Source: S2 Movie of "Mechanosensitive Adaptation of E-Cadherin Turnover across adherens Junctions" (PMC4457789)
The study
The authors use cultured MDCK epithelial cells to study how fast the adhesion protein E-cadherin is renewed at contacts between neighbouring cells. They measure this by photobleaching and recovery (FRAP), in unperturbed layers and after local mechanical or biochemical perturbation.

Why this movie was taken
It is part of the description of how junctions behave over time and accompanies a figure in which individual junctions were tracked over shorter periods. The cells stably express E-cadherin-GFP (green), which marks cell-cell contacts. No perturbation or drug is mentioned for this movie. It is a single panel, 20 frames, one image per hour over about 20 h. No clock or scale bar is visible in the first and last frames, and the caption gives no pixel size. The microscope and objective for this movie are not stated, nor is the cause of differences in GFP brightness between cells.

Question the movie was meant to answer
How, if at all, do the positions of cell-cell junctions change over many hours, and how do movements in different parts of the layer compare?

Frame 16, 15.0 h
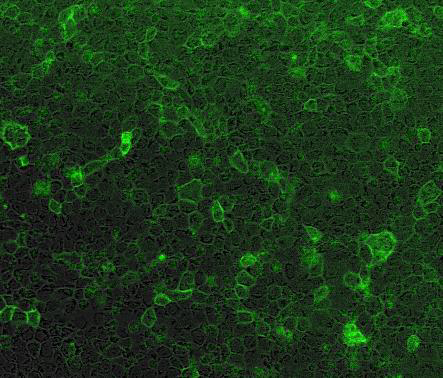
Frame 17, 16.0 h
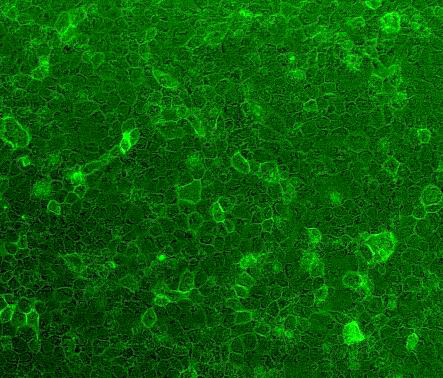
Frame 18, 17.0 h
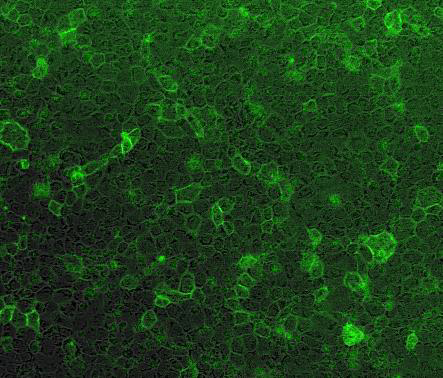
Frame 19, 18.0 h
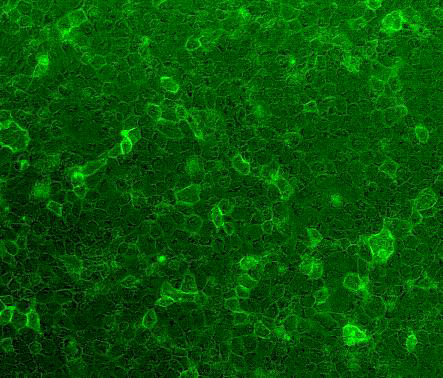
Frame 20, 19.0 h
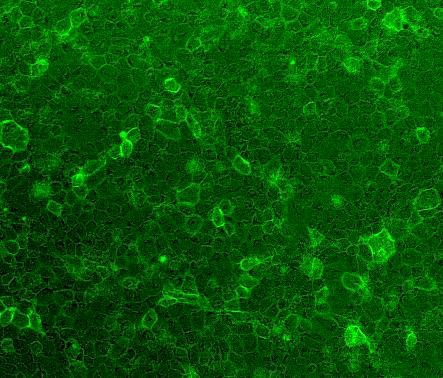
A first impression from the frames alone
A quiet bright cell collapses to a knob within the hour that a row of neighbours becomes a taut strip. Frames: the pair is intact at 14 h. At 15 h the upper cell narrows and its interior fills, its partner turns from flattened to upright, and two faint cells appear stretched end to end toward a hazy bright cell. By 17-19 h the upper cell is a round knob, the flanking cell lies alongside the lower cell, and no gap is seen. Known: neighbours can seal under an extruding cell. Inference: a mechanical link several cells long may connect an extrusion-like collapse to remote cells. Either event could be the cause, because both fall within one frame interval.

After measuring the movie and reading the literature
Shrinking cell pulls in several surrounding cells
In both of the two sudden cell collapses found in this movie, labelled neighbours stretch within the same hour, which looks like the ordinary squeezing-out of a dying cell, although in one of the two the first movement points at a neighbouring row rather than at the shrinking cell.

What cannot be tested comes first. There is no death marker, z-stack or myosin signal, and one frame per hour cannot order two changes within one interval. Cell death, tension and cause are inferred or open.

What is seen holds up. Through 14 h two bright MDCK cells sit as closed E-cadherin rings. At 15 h the upper one is narrow and filled, its partner has turned upright, and two faint cells meet in a strip reaching a hazy bright cell. By 18-19 h the upper cell is a compact knob. The rest of the field stays within about 1 px, while local correlation falls to 0.61 only at this step. Gap signal jumps by 1.18, against a random-segment SD of 0.17. The same gap was bridged at 0-2 h, so the row re-joined.

A scan of all intervals for newly filled bright bodies finds two clear collapses, scoring 1.59 and 1.57; the next site scores 0.71. Labelled neighbours stretch in 2 of 2. In the other collapse, at 4-5 h, two become teardrops aimed at the knob and later relax, though only one side's gap signal rises clearly. Published accounts describe this kind of change: junctions meeting a dying cell lengthen within a few cell diameters (PMC8789724), with uneven protrusions and cables in MDCK neighbours (PMC7810754).

First-hour flow toward the collapsing cell is only 1 of 2. It holds at 4-5 h, within about 6 px. In the queried event both cells of the pair move 8-10 px toward the row. The 14-15 h sink is not localised; the 14-16 h sink, (122,152), lies nearer the row end; at 15-16 h it reaches the pair. With pair and strip masked, 14-16 h data cannot choose. Row contraction first, or loss of an unseen dim cell, remains possible; averaging found no missing cell but contrast is poor. The hazy end cell also condenses weakly in that hour.

The mechanical-link idea is partly supported. Coordinated inward movement is seen, about 2.5 px at 30-45 px range at 16-17 h, down to 1.5 px by 19 h. Cells north-west and south-west of the row also move in, so it is not specific to the row. A strip elsewhere has no new knob beside it. The review reports lower, not higher, tension in lengthening junctions.

The source paper does not discuss the event in the text searched, any of its four main figures, S1 or S3 Fig. It cites the movie for uncorrelated junction movements; this is one local exception. What is new is a single offset pull, in one event.

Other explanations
(a) Contraction or neighbour exchange at the row came first and dragged the pair; collapse secondary or coincidental: about 17%. For: the pair moves toward the row, the 14-16 h sink lies nearer the row end, the row had been joined before, and most shrinkage follows 15 h. Against: the 15-16 h sink is on the pair; 1 event only; masked data do not choose. Order untested at 1 frame per hour.
(b) A dim, unseen neighbour was lost in the gap in the same hour: about 10%. For: it would give the offset. Against: averaged images show no identifiable missing cell, but contrast is poor.
(c) The knob is a tilted or rounded living cell: about 7%. Against: compact for about 4 h with no division seen. For: no z and no dispersal by 19 h.
(d) Drift, focus or display artefact: under 1%. The rest of the field stays aligned.

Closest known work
Nearest: PMC8789724 (opened, passages read), review of the epithelial response to apoptosis. Same: junctions meeting the dying cell elongate, shape changes stay within a few cell diameters, extrusion takes tens of minutes. Differs: tension in those junctions is reported to fall, against the word 'taut'; the passages describe no offset pull along a row.
PMC7810754 (opened, passages read), MDCK apoptotic extrusion: neighbours use lamellipodia and non-uniform, discontinuous actomyosin cables. Same: cell type, closure by neighbours, uneven forces. Differs: extrusion confirmed and actin and force imaged; the passages describe no re-joining row or moving pair.
PMC4457789 (opened, source): same movie, event not discussed.
PMC6353629 (abstract only): stretch induces linear multicellular actomyosin cables; no actin here.
Left as new: one event in which the first-hour displacement is offset toward a row that re-joins.

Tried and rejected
Whole-field inward-flow scan: top hits 4-5 h at the second knob, 5-6 h near the top edge, and 14-15 h at (108,138) with unbalanced sectors, so it does not locate a sink. First sink script crashed, rerun. Half-maximum area does not measure collapse, because ring and filled cells give similar counts; outline extents used instead. Hole fraction is unstable before the event. A first null run returned nothing, rerun. Frame averaging to find a lost dim cell was inconclusive. An elongated strip near (155-200,290-300) exists at 12-19 h with no new knob beside it, so strips do not imply collapse. The collapse scan detects only bright cells; dim collapses would be missed.

